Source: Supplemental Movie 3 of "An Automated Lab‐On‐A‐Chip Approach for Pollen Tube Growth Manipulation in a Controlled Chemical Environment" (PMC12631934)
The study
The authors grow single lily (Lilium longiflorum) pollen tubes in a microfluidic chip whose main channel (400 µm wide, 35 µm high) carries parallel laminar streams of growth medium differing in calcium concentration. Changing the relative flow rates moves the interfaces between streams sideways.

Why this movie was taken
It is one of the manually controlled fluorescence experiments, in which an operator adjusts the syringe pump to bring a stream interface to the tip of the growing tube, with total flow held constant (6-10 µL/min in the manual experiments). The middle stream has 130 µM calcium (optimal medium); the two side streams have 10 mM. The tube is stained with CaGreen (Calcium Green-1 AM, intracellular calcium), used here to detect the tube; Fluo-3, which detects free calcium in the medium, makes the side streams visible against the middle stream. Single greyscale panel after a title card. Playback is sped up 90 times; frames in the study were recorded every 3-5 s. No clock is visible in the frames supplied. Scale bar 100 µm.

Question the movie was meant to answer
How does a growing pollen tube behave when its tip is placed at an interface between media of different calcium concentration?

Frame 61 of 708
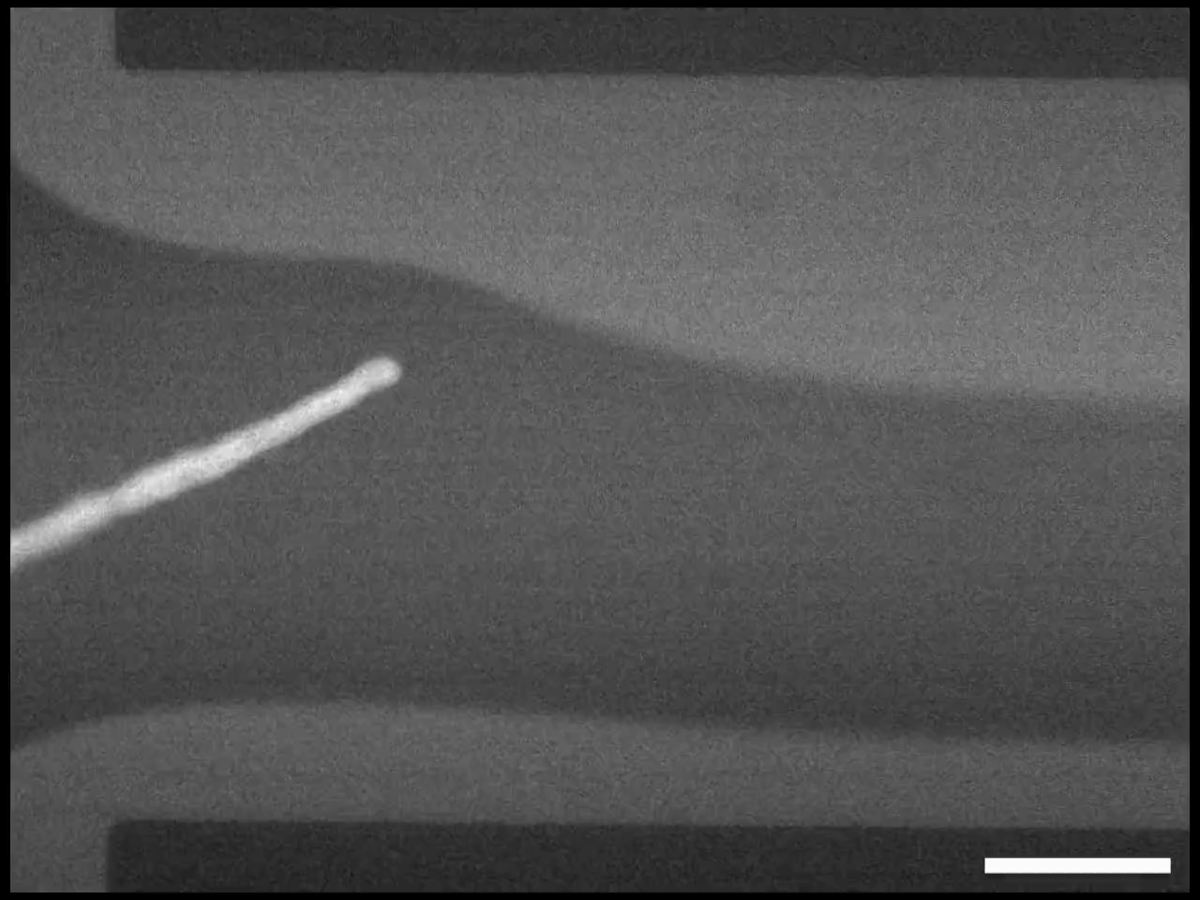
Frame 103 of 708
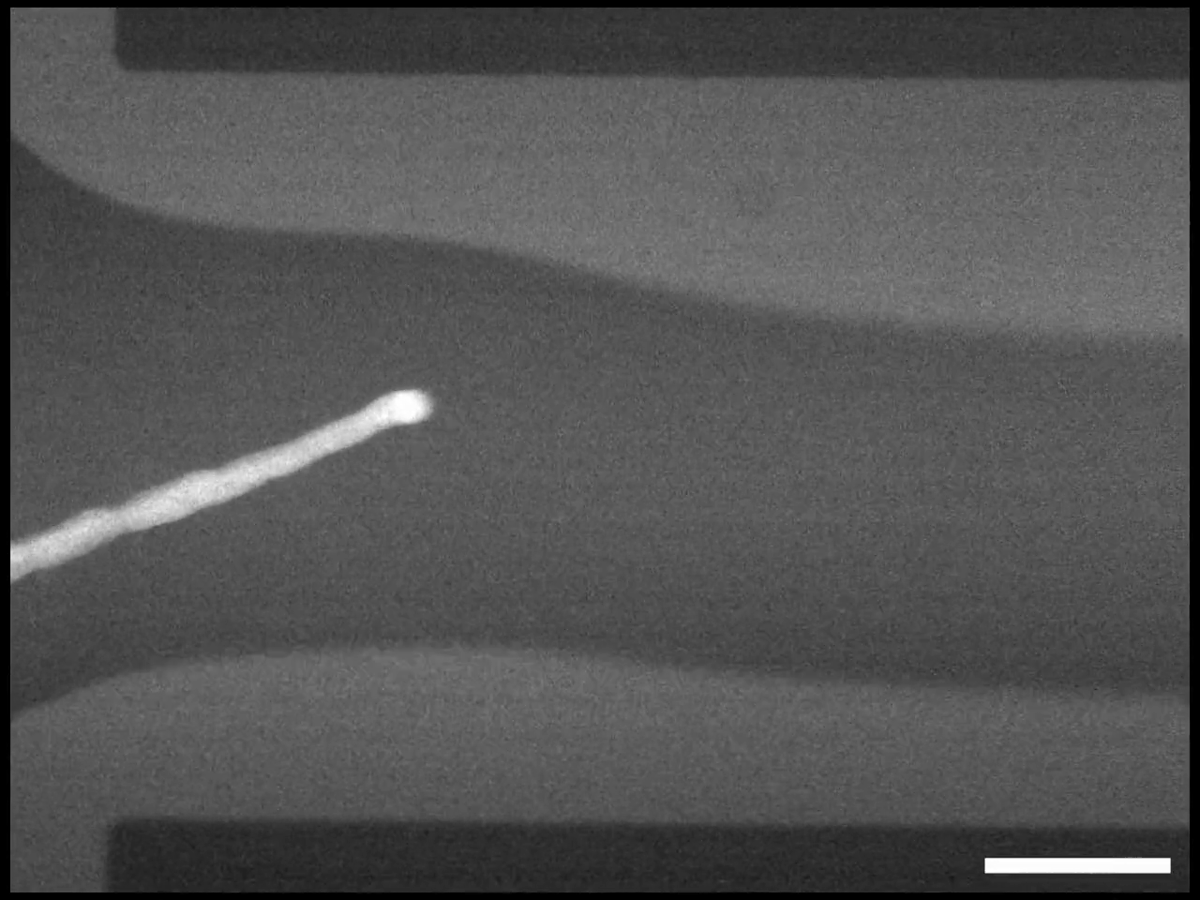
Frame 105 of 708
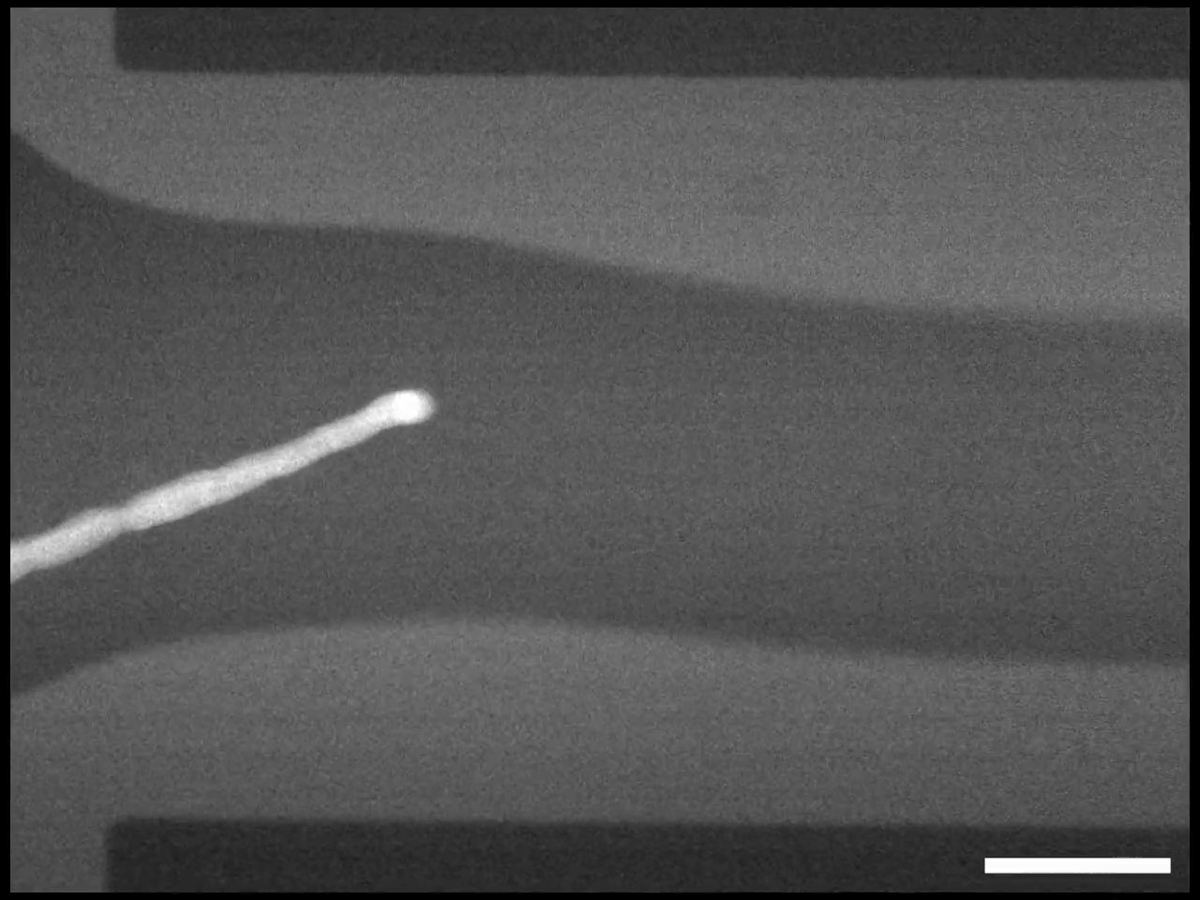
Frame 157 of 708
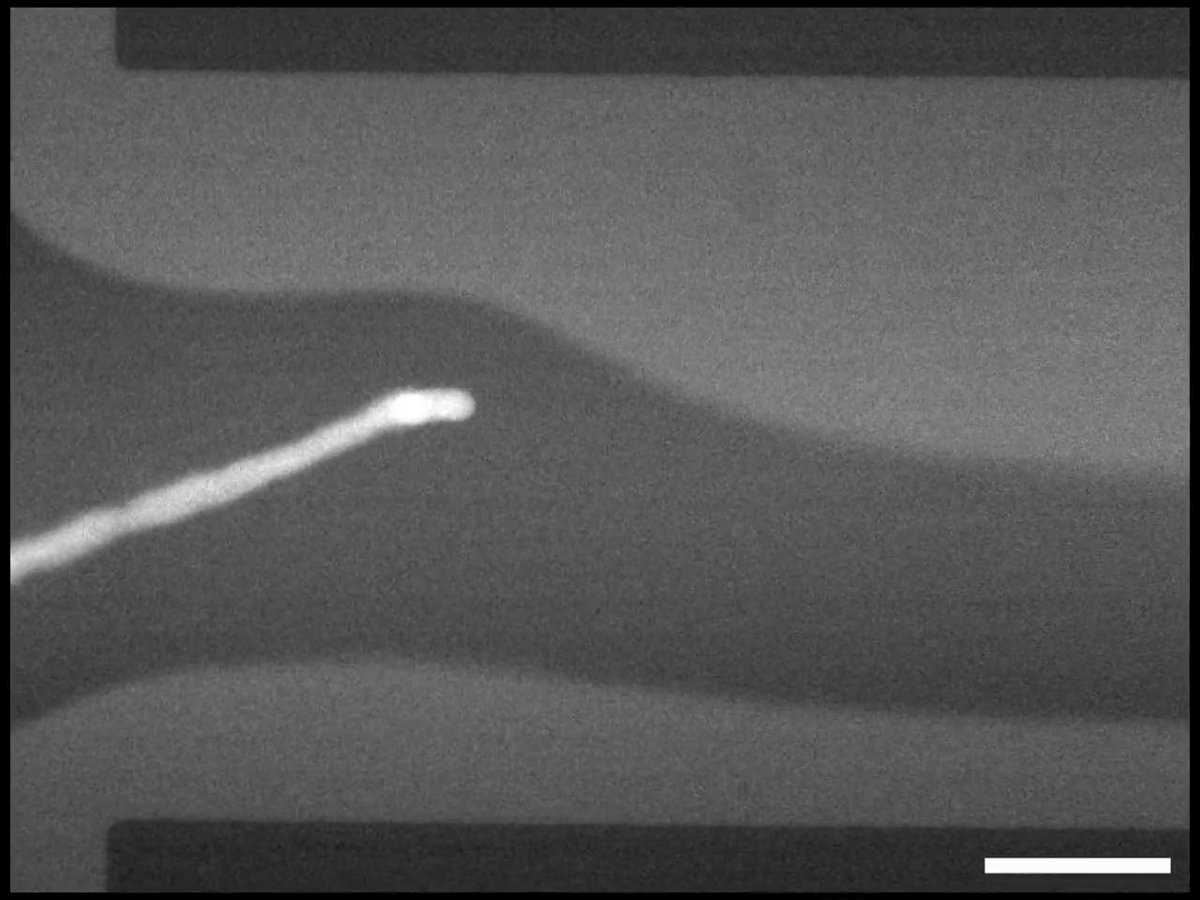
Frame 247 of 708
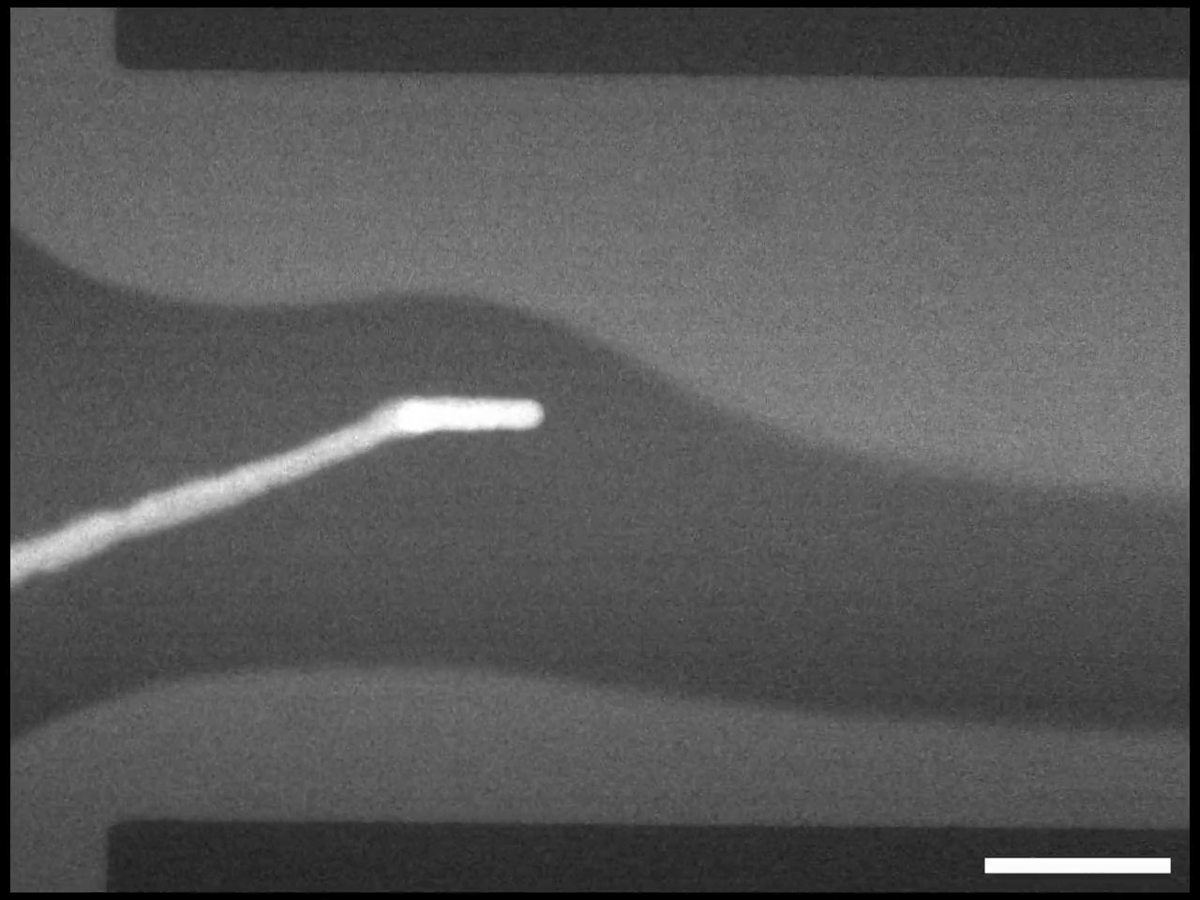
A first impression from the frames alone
Both clear shank swings are followed by an apical turn and a rise in intracellular dye signal. Seen: the first swing (about frames 61-81) is followed by a slow, swollen, brighter apex and then a new growth axis. The second (about frames 283-303) coincides with a small kink, after which the older shank starts to brighten. The medium signal stays steady and no visible 10 mM contact occurs either time. Known: pollen tubes are thought to have mechanosensitive calcium entry. Inference: bending or drag could open such channels and move the secretion site, making mechanical stress a steering cue separate from bath calcium. Two events are too few to establish a link, and a focus change during each swing could mimic the brightening.

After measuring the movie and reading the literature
Sideways tube swings do not reliably precede turns
One lily pollen tube swings sideways twice in this movie, but in the only swing whose start was filmed the tip began to turn before the fast swing, so the idea that swinging triggers the turn and the dye rise is not supported.

The idea needs a test of order, and in the one swing where that test can be run it came out against it. Tests of cause (flow pulses in uniform medium, a ratiometric sensor, a channel blocker) cannot be run on this movie.

The first reader saw two sideways swings of one pollen tube, each followed by a turn of the tip and a rise in dye signal, and proposed that bending steers the tube. Both swings are real.

In the first, the tube is already swinging when filming begins. Its angle relaxes from 24 to 20.5 degrees in twenty frames, about a minute. The tip is already bent about 10 degrees from the shank, so which came first is unknown. While the tube settles, the tip advances at less than half its later rate, its signal climbs from 201 to 247, and it bends a further 8 degrees. Fixed walls show no focus change during that rise. This part fits the first reader, except that the shank that moved hardly brightens.

In the second, the tip begins to turn at frame 270 (95% range 266-275) and the fast swing begins at 285 (283-286). Mean shank brightness starts rising between about 264 and 277. Position by position this is less clear: one of four places brightens clearly before the swing, two are unresolved and one clearly follows. A slow drift had been under way since about frame 195, so gradual loading is not excluded. That the bend caught more flow and caused the swing is inference. A third turn occurs with the shank still, with a calcium interface at the tip.

The brightening never recovers and ends in saturation. Calcium Green-AM is single-wavelength and known to be sequestered in vesicles, so dye build-up is at least as likely as calcium entry. Neither was tested.

Of five other movies, one partly repeats the first event: Movie 4 opens with a sideways shift, then a turn and brighter tip, but with a calcium interface close by. Movie 5 turns without an early swing. The authors report no turns in 14 control tubes when relative flows changed, without saying whether those tubes were deflected.

The source paper shows and plots these turns; in what I read it does not discuss swings or dye brightness. One loose end: during the first turn the visible interface is 57-87 um from the tip, beyond the authors' modelled +/-30 um range. Exposure before filming could explain it. A mechanical contribution remains possible for the first turn, at about one in ten.

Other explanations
1. Mechanical cue opens calcium channels and moves the growth site (about 10%). For: swing 1 overlap; Movie 4; slow drift before the second event. Against: fast swing 2 comes after turning starts; the shank that moved did not brighten after swing 1; turn 3 has no swing; authors saw no turning in 14 control tubes (5+5+4) when relative flows changed, though shank deflection was not reported.
2. Calcium exposure before filming explains turn 1 (about 35% for turn 1 alone). For: tip already bent at frame 61, interface receding 57 to 87 um. Against: no exposure is visible.
3. Sided calcium during filming causes turns 1 and 2. Against: tip-interface distance 57-87 um at turn 1, about 41-51 um at turn 2, outside the authors' +/-30 um range (20 mM simulation). Not excluded: tube height and near-wall diffusion unknown; distance later falls to 27-36 um while the second turn continues.
4. Focus change. Not the cause of either rise (only clear step about 119-121); may contribute to later apical dimming.
5. Rigid rotation mistaken for turning. Rejected: tip angle relative to the shank also changes.

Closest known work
Nearest opened: PMC12631934 (source): same tube, same turns plotted; attributes turns to calcium, not flow. Left as new: only the measured order of swing, turn and dye rise, and the slowed, brighter apex during swing 1, in one tube.
PMC5158026 (opened, search passages only): lily tubes on a chip, Calcium Green-1 AM in the medium, with a note on low sub-cellular resolution and sequestration into vesicles; supports caution about slow brightening; no swing-turn link in those passages.
Abstract openings only, not opened: PMC5371762 (calcium follows growth in oscillating lily tubes), PMC6092427 (lily tubes pulse on a spatial oscillator), PMC4726441 (tubes respond to mechanical and electrical cues; tests electric fields).
Eight searches found no paper linking passive shank deflection to an apical turn and dye rise; titles and abstracts only. That a slowed, swollen tip with altered calcium can set a new axis is general knowledge, not read here.

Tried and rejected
Tests the causal claim needs and that cannot be run here: flow pulses in uniform medium, a ratiometric sensor, a channel blocker, unsaturated raw data, and footage before frame 61. Order test: run, came out against the claim for swing 2.
Stage drift: walls fixed to a few px. Focus: wall sharpness flat through both rises. Lamp change: side stream steady near 100. Pump step at swing 2: downstream interface steady, about 480-505 px; pump steps near 370 and 455 moved the interface but the shank angle by no more than about 0.5 deg. Whole-movie correlation of shank and relative-heading speeds is weak (0.2); brightening correlates with shank speed at 0.28 at zero lag and 0.51 at +40 frames, the direction the first reader predicted, but slow trends dominate it and it is not decisive. Movie 5 tip tracking failed and was discarded. First measuring scripts failed and were fixed.

